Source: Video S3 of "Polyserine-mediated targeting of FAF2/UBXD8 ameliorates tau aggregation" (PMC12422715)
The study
The authors fuse candidate proteins to a polyserine stretch, meant to direct them to tau aggregates, and test in cultured cells, flies and mice what this does to tau aggregation.

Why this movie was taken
It is one of four live-imaging conditions (Halo alone, polyserine-Halo, FAF2-Halo, polyserine-targeted FAF2-Halo); this one is the targeted FAF2. FAF2/UBXD8 is a membrane protein known as an adaptor for the segregase VCP. The cells are HEK293T tau biosensor cells, which stably express a P301S tau repeat domain fused to CFP and YFP. Cy3-labelled fibrils of recombinant tau (seeds, 0.05 µM) were added just before imaging, 24 h after plasmid transfection. Dyes: Hoechst for nuclei (presumably blue), YFP-tau (presumably green), Cy3 seeds, and JF646 ligand on the Halo-tagged protein. The paper does not give the display colours for this movie; magenta is Halo in its fixed-cell images, but here that is unsure, as is the colour of the seeds. Single panel, spinning-disk confocal, one frame every 10 min for 18 h; printed clock in h:min. Scale bar 5 µm.

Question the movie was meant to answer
In cells given polyserine-targeted FAF2, what happens to the added tau seeds, the cell's own YFP-tau and the Halo-tagged protein over time?

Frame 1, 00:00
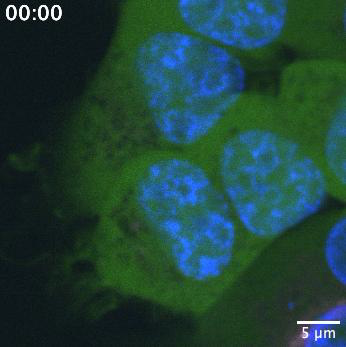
These HEK293T cells carry a tau aggregation sensor: a P301S repeat domain, tagged with CFP or YFP, that stays soluble until a fibril templates it. Added seeds must first enter the cell and reach the cytosol, which is the rate-limiting step for seeding in other HEK293 work (PMC9108550). There, seed ends recruit tau monomers and grow into inclusions. FAF2 normally sits in ER and lipid-droplet membranes, where it recruits VCP, which unfolds and extracts client proteins and, in another HEK293 tau sensor, takes tau fibrils apart (PMC9894937). Polyserine should bring FAF2, and perhaps VCP activity, to tau aggregates; the movie tests whether that changes their growth or persistence.

At this point the sensor is unconverted. YFP-tau fills the cytoplasm evenly and also appears between the Hoechst-dense chromatin, as expected of a small, soluble protein, and no cell in view holds a bright focus. Its level differs between neighbours, so they will probably differ in how much substrate they offer a seed. No seed can be identified with confidence inside a cell. A weak extra signal beside some nuclei, stronger around the nucleus of the cell entering beside the pair, is very probably Halo-tagged FAF2: the same display signal fills cytoplasm and nucleus in the companion movie of Halo alone, but keeps out of nuclei and lies beside them in the untargeted FAF2 movie, as an ER protein would. Expression varies widely between cells, as in transient transfection. The nuclei are intact and in interphase.

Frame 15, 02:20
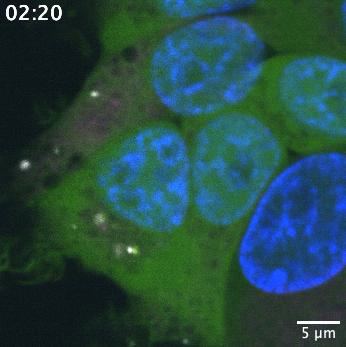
The cells are now probably taking up seeds. Two compact foci appear at 00:40, one beside the nucleus of the lower-left cell and one at that cell's free edge. The perinuclear one stays; the edge one is not seen as a bright spot again, as a seed that detaches or leaves the section would do. By 01:30 the cell holds a small perinuclear cluster and its upper neighbour has one focus; by 02:20 others lie toward that neighbour's free edge. Tau fibrils typically bind surface heparan sulphate, and in HEK293 cells assembled tau enters by clathrin- and dynamin-dependent endocytosis (PMC9108550), so a perinuclear cluster fits endolysosomal cargo, though it could include cytosolic seed.

The foci are neutral in tone, as are particles lying in cell-free space in the companion movies, so this is how Cy3 seed is displayed and a white focus need contain nothing else. One focus has a YFP-rich edge beyond that neutral signal, perhaps early templating of YFP-tau, but the surrounding sensor stays diffuse and is not visibly depleted.

A faint haze of Halo-tagged FAF2 becomes clearer in the upper neighbour's cytoplasm, sparing round, vacuole-like spaces. The large-nucleus cell moving in has little YFP-tau, so it offers little substrate.

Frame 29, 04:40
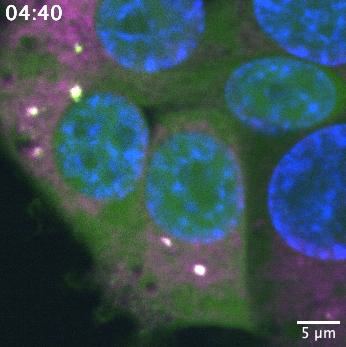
The seeded foci persist and some now incorporate YFP-tau, while Halo-tagged FAF2 rises through the cytoplasm without yet gathering on them. In the left-hand cell of the central pair, three foci last from 03:10; the one against the nucleus grows from about 1.2 to 2 µm² by 04:40 and carries more YFP than its neutral seed signal explains. A YFP-rich focus also marks the upper-left cell, as templated growth on cytosolic seed would. The pair's right-hand cell gains bright foci between 03:50 and 04:20 without a YFP surplus, so these may be mostly seed, perhaps still in endolysosomes.

The FAF2 haze strengthens in the upper-left cell, the pair and the low-tau cell. It avoids nuclear interiors and edges some nuclei, supporting an ER pool. Continued synthesis after transfection could explain this, as could ongoing JF646 labelling. The rims of the left cell's foci hold less FAF2 relative to YFP than the cytoplasm around them, and the right cell's focus has only a slight surplus, so selective recruitment is not evident.

Diffuse YFP-tau dims slightly even in a neighbour without visible foci, so bleaching or a focal shift is likelier than depletion. No focus clearly dissolves, so there is no evidence yet of VCP-driven clearance.

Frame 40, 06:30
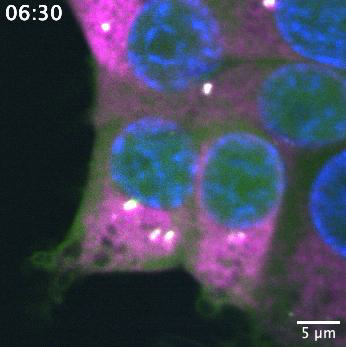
The seeded aggregates persist and travel with the organelle-rich cytoplasm, while the presumed Halo-tagged FAF2 signal keeps rising. As the left cell of the pair draws back from its free edge, its three foci swing as a group around the nucleus, from its upper left to below it. The FAF2-rich region swings with them, suggesting that the foci are held among perinuclear membranes or endolysosomes. The nucleus-abutting focus keeps a YFP-rich edge, consistent with incorporated sensor, but does not grow steadily.

In the right-hand cell, two foci converge beside the nucleus by 05:20 and look like one from 05:40. By 06:30 they are paler and two again, so fusion is unlikely; a focal shift explains the fading as well as clearance would.

FAF2 signal now outlines that cell's nucleus, strengthening the ER and nuclear-envelope reading. It is bright throughout the surrounding cytoplasm, so sharing a region with foci does not prove recruitment. Diffuse YFP-tau remains, especially at the cell margins.

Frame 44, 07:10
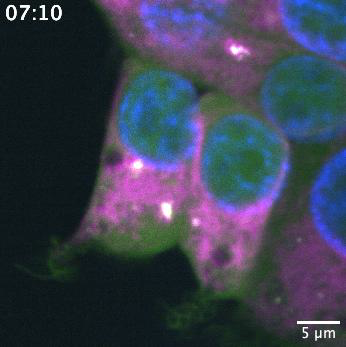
The seeded foci are regrouping, and one now shows Halo-tagged FAF2 gathering on an aggregate. In the cell above the pair, a compact focus has no surplus of FAF2 around it at 06:30 and little at 06:40, but gains a clear, lopsided FAF2 fringe at 06:50 and is an irregular cluster by 07:10. The cytoplasm around it is only faintly labelled, so crowded ER explains this less easily than elsewhere, and Cy3 seed is displayed neutrally, so newly arrived seed cannot produce it. Polyserine-driven recruitment fits; foci examined in the untargeted FAF2 movie have no such fringe. A patch of ER or a lipid droplet pressed against the aggregate remains possible, and this is one focus in one cell.

In the pair's left cell, the two lower foci touch by 06:50 and form one elongated body by 07:00. Clustering of endolysosomes or aggregates could do this; overlap along the optical axis remains possible. The right cell's focus disappears and returns, so its absence was not clearance.

A rounded, FAF2-poor lobe at the left cell's lower edge still holds YFP-tau. The sensor is therefore not exhausted, and FAF2 again follows the organelle-rich region.

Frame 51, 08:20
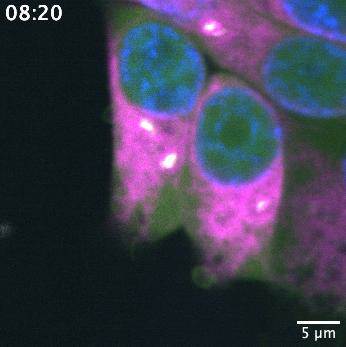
The left cell of the pair keeps its aggregates without lastingly enlarging or clearing them. Its elongated lower body turns from upright to crosswise and back between 07:10 and 08:00 and looks two-lobed at 08:10, yet its parts never separate. That makes chance optical overlap less likely than before and favours linked aggregates or clustered endolysosomes. Both of this cell's foci show YFP-tau strongly at 08:00, supporting incorporated sensor, and the FAF2-poor lobe still holds diffuse YFP-tau.

Halo-tagged FAF2 rises further throughout the pair's cytoplasm. The upper cell's focus keeps its FAF2 fringe through the interval as it compacts and spreads again, so that association lasts at least an hour and a half and is not a passing contact. The right cell's focus is lost, and a pale one appears on its opposite side by 08:10; its identity is uncertain.

YFP-filled ruffles come and go at the free edges, with round spaces excluding both proteins just behind them. These could be macropinosomes, though in HEK293 cells a macropinocytosis inhibitor left cytosolic entry of tau assemblies unchanged (PMC9108550), so they need not supply the seed that matters.

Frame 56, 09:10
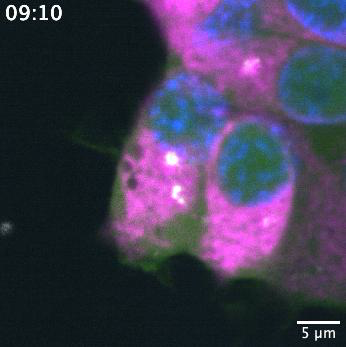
The left cell of the pair keeps its aggregates while remodelling its free edge, probably taking up fluid there. A YFP-filled ruffle extends from its outer side at 08:40, and by 08:50 round spaces excluding both proteins lie just behind it, persisting as the protrusion thins. This sequence strengthens the macropinosome reading, though none of these spaces visibly carries seed.

The lower body in this cell opens from a compact mass into a hook at 08:50 and a chain of lobes by 09:10. It is therefore probably several linked aggregates or clustered endolysosomes. Loosening could in principle reflect VCP-driven disassembly, but the pieces stay together and bright, and its partner remains compact beside the nucleus.

The upper cell's focus is paler by 09:00 and has a FAF2-rich, irregular outline at 09:10. Less YFP or seed signal there could mean tau loss, but a changing focal plane is likelier, since that cell's nucleus simultaneously comes into view. FAF2 in the surrounding cytoplasm is now stronger and the fringe stands out less, so recruitment is harder to judge here than when the cytoplasm was faint.

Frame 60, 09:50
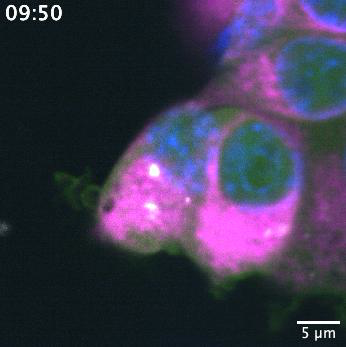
Both aggregates of the left cell persist, with no net growth or loss in the one against the nucleus. Its partner below draws together at 09:20 and then shrinks only slightly, from about 2.1 to 1.8 µm² by 09:50, at undiminished brightness. A FAF2-rich surround makes it look softer, but the cell is also reshaping and a small focus at the pair's border is visible only at 09:20 and 09:50, so a tilt or focal change is at least as likely as VCP-assisted loosening.

The cell above withdraws from the free edge, and its focus vanishes between 09:20 and 09:30 as its cytoplasm shifts. That is probably displacement out of view, not clearance.

Halo-tagged FAF2 becomes nearly uniform and close to display saturation in the right cell, so local enrichment there can no longer be judged. That cell's pale focus persists as two spots without obvious YFP. The left cell's ruffles fold into loops, retract and reappear; the earlier round spaces are gone by 09:20 and others appear later, consistent with transient macropinosomes.

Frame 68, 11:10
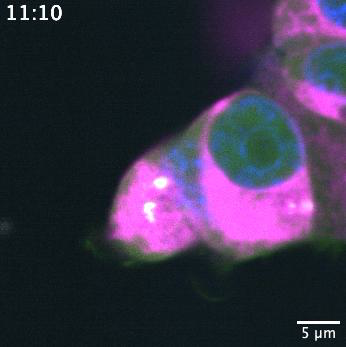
The left cell of the pair keeps both of its main aggregates, and the lower one fades and then recovers. It pales from 10:00 and only about 0.6–0.8 µm² of it stands out at 10:10–10:20, but it is back to about 2 µm² by 10:50 and is a bright, hooked, lobed body at 11:00 and 11:10. The same size and place after half an hour point to tilt or defocus; VCP-assisted disassembly would have to be matched by equally fast regrowth. The focus against the nucleus elongates slightly but stays near 2.1 µm².

A smaller focus shifts from the pair's border at 09:50 to the left cell's lower edge by 10:40, is faint at 10:50 and then is no longer seen. Directed vesicle transport is possible, but so is passive displacement; its loss cannot be read as clearance or export.

The right cell's two pale foci nearly vanish at 11:00 and reappear at 11:10, again arguing against dissolution. Halo-tagged FAF2 still rises, including in a dense cap beside the upper neighbour's nucleus, consistent with ER-rich cytoplasm. Near-saturated signal around the pair's aggregates still prevents judging recruitment.

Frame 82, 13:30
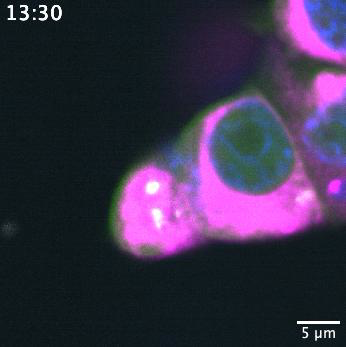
The left cell of the pair contracts into a smooth, rounded shape but retains both main aggregates, again without clear growth or clearance. Its ruffles are gone by 12:20, and a smaller focus lies beside the lobed lower body by 13:30. The right cell's pale foci vanish at 12:00, return from about 12:30 and are distinct again by 13:30, so this was another absence without clearance.

A different body enters view in the weakly labelled neighbour at 11:40: compact, strong in Halo-tagged FAF2 and lacking obvious YFP. It persists to 13:30. Seed is displayed neutrally and appears as a separate small focus near it at 12:00, so the body is not seed. Polyserine proteins form assemblies of their own in other work (PMC12926022), so this may be one without tau; a Hoechst-positive patch beside it from about 12:10 also allows engulfed debris or lysosomal cargo.

The upper neighbour's FAF2-rich cap moves from below its nucleus around to above it, as an ER-rich region repositioning would. A FAF2-rimmed oval at the right cell's margin, at 12:40 and 13:10, is gone by 13:30, perhaps a transient vesicle or membrane fold.

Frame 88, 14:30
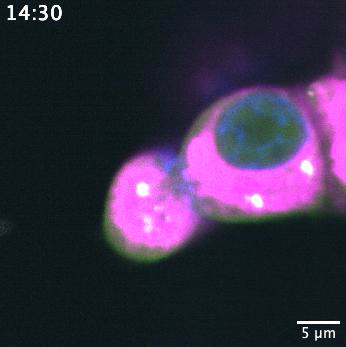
The right cell of the pair now shows two bright seeded foci, so seeded material persists despite abundant Halo-tagged FAF2. At 13:40 a compact focus brightens beside its pale spot at the outer margin. From 14:00 it moves about 6 µm along the cell's lower side with a paler companion, as the cell rounds and its nucleus flattens. A second focus, at most a pale patch at 14:20, is bright by 14:30. Ten minutes is short for templated growth, so movement into the focal plane is likelier.

A cell above the pair breaks up at about this time. A FAF2-rich cell borders the view until 14:00; at 14:10 Hoechst-positive, FAF2-rich fragments and smooth round bodies containing YFP-tau lie there, and a small FAF2-positive sphere drifts by at 14:20. This fits apoptosis of that cell, although the fragments could come from another just outside the field. The cause is unknown.

The left cell keeps its compact focus, but its lower body becomes several paler spots by 14:30. Disassembly is possible, though similar fading has reversed before. Rims of diffuse YFP-tau remain. The neighbour's FAF2-rich body leaves view, so its fate is unknown.

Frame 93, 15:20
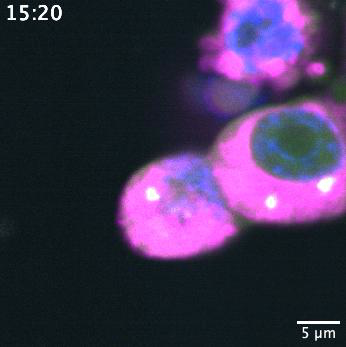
The pair keeps its main seeded aggregates, while debris and a blebbing cell lie just above it. The right cell's two foci stay bright and similarly spaced for the whole interval, and the left cell's compact focus persists beside the nucleus. Abundant Halo-tagged FAF2 has not cleared them.

The left cell's lower spots fade stepwise and are almost lost by 15:20. VCP-assisted disassembly is possible, but the nucleus comes into view from 14:40, so the cell is probably rotating or the focal plane moving through it. Its YFP-rich, FAF2-poor lower rim also shrinks until FAF2 reaches the edge, fitting either that shift or ER filling the cortex.

Above the right cell, Hoechst-positive fragments like those at 14:10 reappear at 14:50, then smooth round bodies holding both YFP and FAF2 signal. By 15:20 a cell with bright, clumped chromatin and FAF2-rich blebs lies there. Chromatin fragments, detached spheres and blebs together make apoptosis likelier than mitotic blebbing; phototoxicity, FAF2 overload and tau stress cannot be separated. The untargeted FAF2 movie also contains shrunken, FAF2-bright cells with dense nuclei, so tau targeting is not needed for such cells to appear.

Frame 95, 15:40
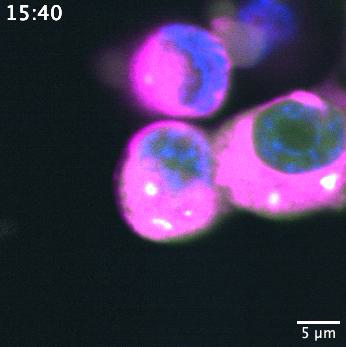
The left cell of the pair has kept its lower aggregate. The material that had almost vanished at 15:20 is a faint spot at 15:30, then a bright, elongated body with a small companion at 15:40. The fading I considered as VCP-assisted disassembly was therefore more likely rotation or defocus, particularly as the nucleus changes outline and a thin YFP-tau rim returns at the lower edge. De novo growth to this size in 10 min is unlikely. The right cell keeps both foci, the inner one somewhat paler, so abundant presumed Halo-tagged FAF2 has still not visibly cleared them.

That FAF2 signal also forms a sharp, lens-shaped body over the right cell's nucleus from 15:30, perhaps folded ER or a flattened bleb.

The blebbing cell shifts out of view while a smooth, round cell with a dense Hoechst crescent arrives by 15:40. They may or may not be the same cell. Marginated, compact chromatin supports apoptosis over mitosis, but its cause remains unknown.

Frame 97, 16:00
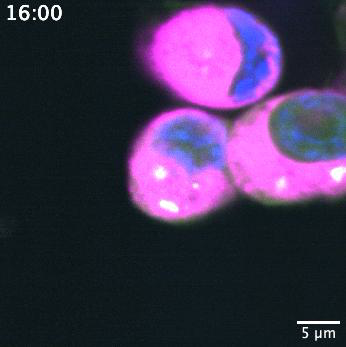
The pair still holds its seeded aggregates, so abundant presumed Halo-tagged FAF2 has not visibly cleared them by 16:00. In the left cell, the compact focus stays beside the nucleus and the small companion persists. The lower body thickens into a short bar by 15:50, then keeps that size; after its near-disappearance at 15:20, this is probably a better view of the same aggregate rather than growth. The right cell keeps both foci.

The rounded cell above contains a focus that is faint at 15:40, sharp at 15:50 and nearly lost at 16:00, most simply by crossing the focal plane. Its nucleus shows little YFP-tau, so sensor substrate may be scarce and the focus could be mostly seed.

I read apoptosis too firmly in that cell: its crescent nucleus keeps chromatin texture without fragmenting, and its smooth outline broadens, so FAF2-rich cytoplasm may simply be indenting the nucleus. The Hoechst-positive debris beside it at 15:40 suggests that the blebbing cell was a different one.

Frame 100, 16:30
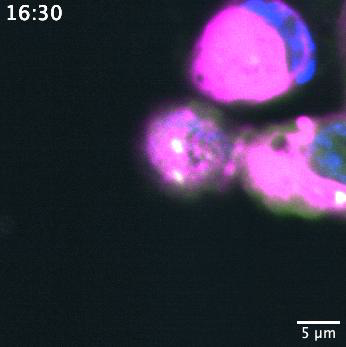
The pair's cells are reorganising their cytoplasm and drawing apart, yet large aggregates persist in both. In the left cell, the compact focus and lower bar stay bright through 16:20. By 16:30 the bar is a smaller spot and the small companion is gone, but the cell's outline has also shrunk and blurred and its nucleus is fading, so the section is probably grazing the cell's top or bottom. Loss of tau cannot be inferred. The mottled FAF2 signal over the nuclear region may be perinuclear ER seen in that section; nuclear damage is possible, while the lack of condensed chromosomes argues against mitosis.

The right cell's paler focus disappears by 16:20, as it has before, while its brighter one remains. By 16:30 its FAF2-rich cytoplasm has a scalloped border, a bud beside the nucleus and a rounded, FAF2-poor space, outside which a YFP-tau rim broadens. Soluble sensor therefore remains.

The upper cell's nucleus stays a textured, unfragmented crescent, again not proving apoptosis.

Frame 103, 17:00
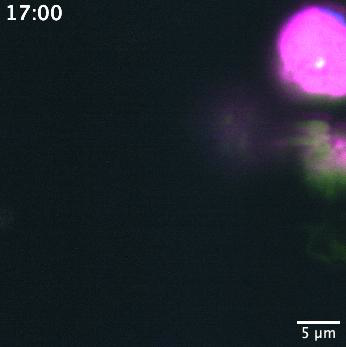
The left cell of the pair keeps both aggregates until it leaves view, so abundant presumed Halo-tagged FAF2 has not visibly cleared them. At 16:40 and 16:50 the compact focus and lower body are both bright and compact, confirming that the blur at 16:30 was a grazing section. By 17:00 only a dim halo remains where the cell was. It has probably lifted or moved out of focus; lysis is possible, but would not readily explain losing both aggregates at once.

The mottling I read as ER over the nucleus now looks like a cluster of small FAF2-poor spaces in the cytoplasm, because the nucleus appears at 16:50 as a crescent on the opposite side. These could be endolysosomes, lipid droplets or stress-related vacuoles.

The upper cell's focus, faint at 16:30, is bright by 17:00, most simply by entering focus. The right cell withdraws, leaving a YFP-tau-rich, FAF2-poor margin, so sensor remains available.

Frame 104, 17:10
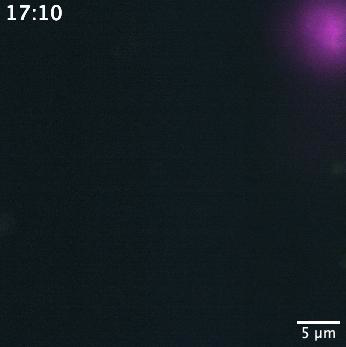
The cells have left the imaged section, so this interval says nothing about whether their tau aggregates grew or cleared. The upper, rounded cell is reduced to a soft glow of Halo-tagged FAF2 without a resolvable border, nucleus or seeded focus. Light spread like this means the cell still holds abundant protein but lies above or below the section; a cell that had lysed in place would more likely leave fragments or a sharp remnant.

The right cell's YFP-tau-rich margin and FAF2-rich cytoplasm are also gone, apart from a barely visible spot, and the left cell's dim halo has vanished. Neighbours are lost one after another within 20 min, and the right cell's border was already smeared at 17:00 as if it moved during the exposure. The faint stationary speck outside the cells keeps its place, blur and brightness meanwhile, which argues against a large focal or sideways jump of the microscope. Collective retraction or detachment of these rounded, loosely attached cells is therefore likelier than focal drift. The last assessable state is persistent aggregates: the left cell's at 16:50 and the upper cell's focus at 17:00.

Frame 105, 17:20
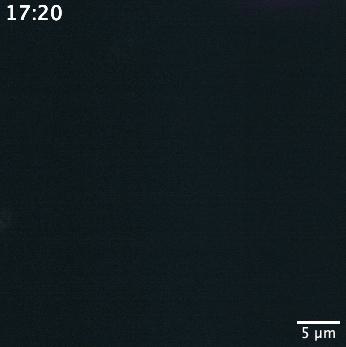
The rounded upper cell has now also left the imaged section, so no cell remains in which seeds, YFP-tau or Halo-tagged FAF2 can be followed. Its broad glow of FAF2 is lost within 10 min, leaving only a trace at the upper edge of the field. FAF2 degradation or aggregate clearance would not by itself remove every cell's YFP-tau and Hoechst signal as well, so movement of the cells away from the section is likelier.

A faint, neutral-toned speck outside the cells stays in the same place with unchanged brightness. It argues against a large sideways shift of the field and also against a large change in depth of the section, and so favours cells rounding up, detaching or crawling away. The speck's tone fits extracellular seed. The trace at the upper edge may be the departing cell or another one, so its survival remains unknown.

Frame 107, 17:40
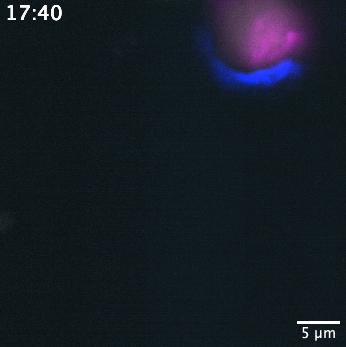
A rounded cell rich in presumed Halo-tagged FAF2 returns to the imaged section, so the disappearance at 17:20 did not mean that every cell had lysed. FAF2 glow creeps in at the upper edge by 17:30, and by 17:40 the nucleus is sharp while the speck at the left edge stays put. The cell has therefore moved in, sideways or in depth; such a fast return suits a rounded, loosely attached cell. Its crescent nucleus matches the earlier upper cell, but identity is unproven.

The nucleus is now a thin, bright arc pressed against the cell's lower side, with FAF2-rich cytoplasm filling its hollow. Crowded membranes could be displacing it, or the chromatin could be condensing in apoptosis; it is not visibly fragmented.

A small FAF2-rich spot lies at the cytoplasm's margin, perhaps folded ER or a polyserine assembly. A neutral haze opposite it could be out-of-focus YFP-tau or seed. Without a resolved seeded focus, neither clearance nor recruitment can be judged.

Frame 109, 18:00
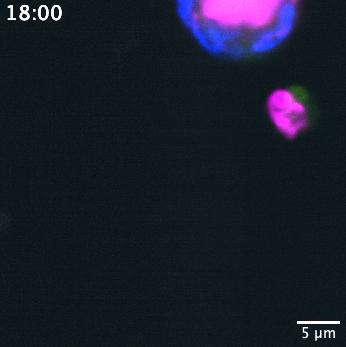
The rounded cell is still packed with Halo-tagged FAF2, which probably deforms its nucleus. At 17:50 a nearly saturated FAF2 mass fills the nuclear hollow, with small rounded spaces along its far side. By 18:00 the Hoechst-stained nucleus cups that mass as a thick, textured band. This weakens the chromatin condensation I raised at 17:40, when the arc was probably a partial section; indentation by crowded ER fits better, though cell stress remains likely.

A lobed, FAF2-rich body about 5 µm across arrives by 18:00, perhaps the one at the upper right corner at 17:50. It shows no distinct Hoechst signal, and a small round lobe holds YFP-tau with little FAF2. It could be a shed cell fragment or apoptotic body, its lobe a bleb containing soluble sensor but little ER.

No seeded focus is resolved, and saturation could hide one. The movie therefore ends without demonstrated clearance: the last aggregates that could be followed persisted, small, and FAF2 enrichment was resolved at only one focus, in the cell above the pair from 06:50.

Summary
These cells carry a soluble tau sensor that a seed can template in the cytosol. Polyserine should bring FAF2, and perhaps VCP, to the resulting aggregates. At 00:00 YFP-tau is diffuse in cytoplasm and nuclei. Compact seed foci appear from 00:40 and persist in several cells from about 03:10, probably at first as endocytosed seed; some then add YFP-tau. The best-tracked focus grows from about 1.2 to 2 µm² between 03:10 and 04:40, then fluctuates between about 1.5 and 2.5 µm² until 16:50. Halo-FAF2 rises for hours, outlining nuclei and filling organelle-rich cytoplasm as an ER protein would (08:20), gathers around one focus (06:50–08:20), and nears display saturation in some cells from 09:50. The foci move with this cytoplasm, cluster, fade and return. Meanwhile cells lose ruffles, round up and retract (12:20–14:30), and a neighbour fragments and blebs (14:10–15:20). At 17:00–17:20 the cells leave the section, probably by retracting or detaching, and at 18:00 a FAF2-packed cell and a probable cell fragment remain.

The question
The movie answers this largely, for a few cells. Seeds appear and last for hours beside abundant FAF2 (08:20, 14:30, 16:30), so targeted FAF2 did not visibly clear them; apparent losses at 10:10, 15:20 and 16:30 reversed by 10:50, 15:40 and 16:40. What is missing is growth. The companion movies form large YFP-tau inclusions in the same time: about 30 µm² with Halo alone, 20–28 µm² with polyserine-Halo, and about 8 µm² in a cell with untargeted FAF2. The followed foci here stay near 2 µm². Soluble YFP-tau also survives, at cell margins and in the right cell's nucleus, which loses only about a fifth of its signal by 14:30; a nucleus in the polyserine-Halo movie loses most of it as an inclusion forms. This fits a block to templated growth more than removal of seed. It is one field per condition, with unequal display scaling, so late seeding or low seed delivery could also explain it. FAF2 surrounds one aggregate from 06:50 in faintly labelled cytoplasm, which seed signal cannot mimic; elsewhere saturation hides any enrichment. Whether VCP is needed is not shown. Counting inclusions in many cells, with channels separate and a VCP-binding mutant, would settle it.

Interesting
1. A FAF2-rich mass indents the nucleus into a crescent (15:40–16:30, 18:00). The untargeted FAF2 movie shows the same from its first frame, while it was not seen in the Halo-alone and polyserine-Halo frames examined, so FAF2 itself is the likely cause rather than targeting to tau. ER overgrowth or lipid-droplet accumulation could do this. The deformation is clear; its mechanism is a guess. Test with ER and lipid-droplet markers, electron microscopy, a caspase reporter and FAF2 lacking its VCP-binding UBX domain.

2. Cytoplasm separates into a FAF2-rich interior holding the foci and a FAF2-poor rim with soluble YFP-tau (07:10, 14:30, 16:30). Aggregates may be tethered to ER or held in endolysosomes, away from some of the sensor, which could itself limit growth. I am fairly confident of the zones, less of tethering. Test with LAMP1 and ER markers, microtubule depolymerisation and YFP photobleaching.

3. Ruffles precede round spaces excluding both proteins (08:40–08:50), then stop in the left cell as it rounds up (12:20). These may be macropinosomes, but none was seen to carry seed, and in HEK293 cells tau assemblies reached the cytosol by clathrin- and dynamin-dependent uptake that a macropinocytosis inhibitor did not change (PMC9108550). Confidence is moderate for macropinosomes, low for seed uptake. Test with fluorescent dextran, Cy3 seed, EIPA and a dynamin inhibitor.

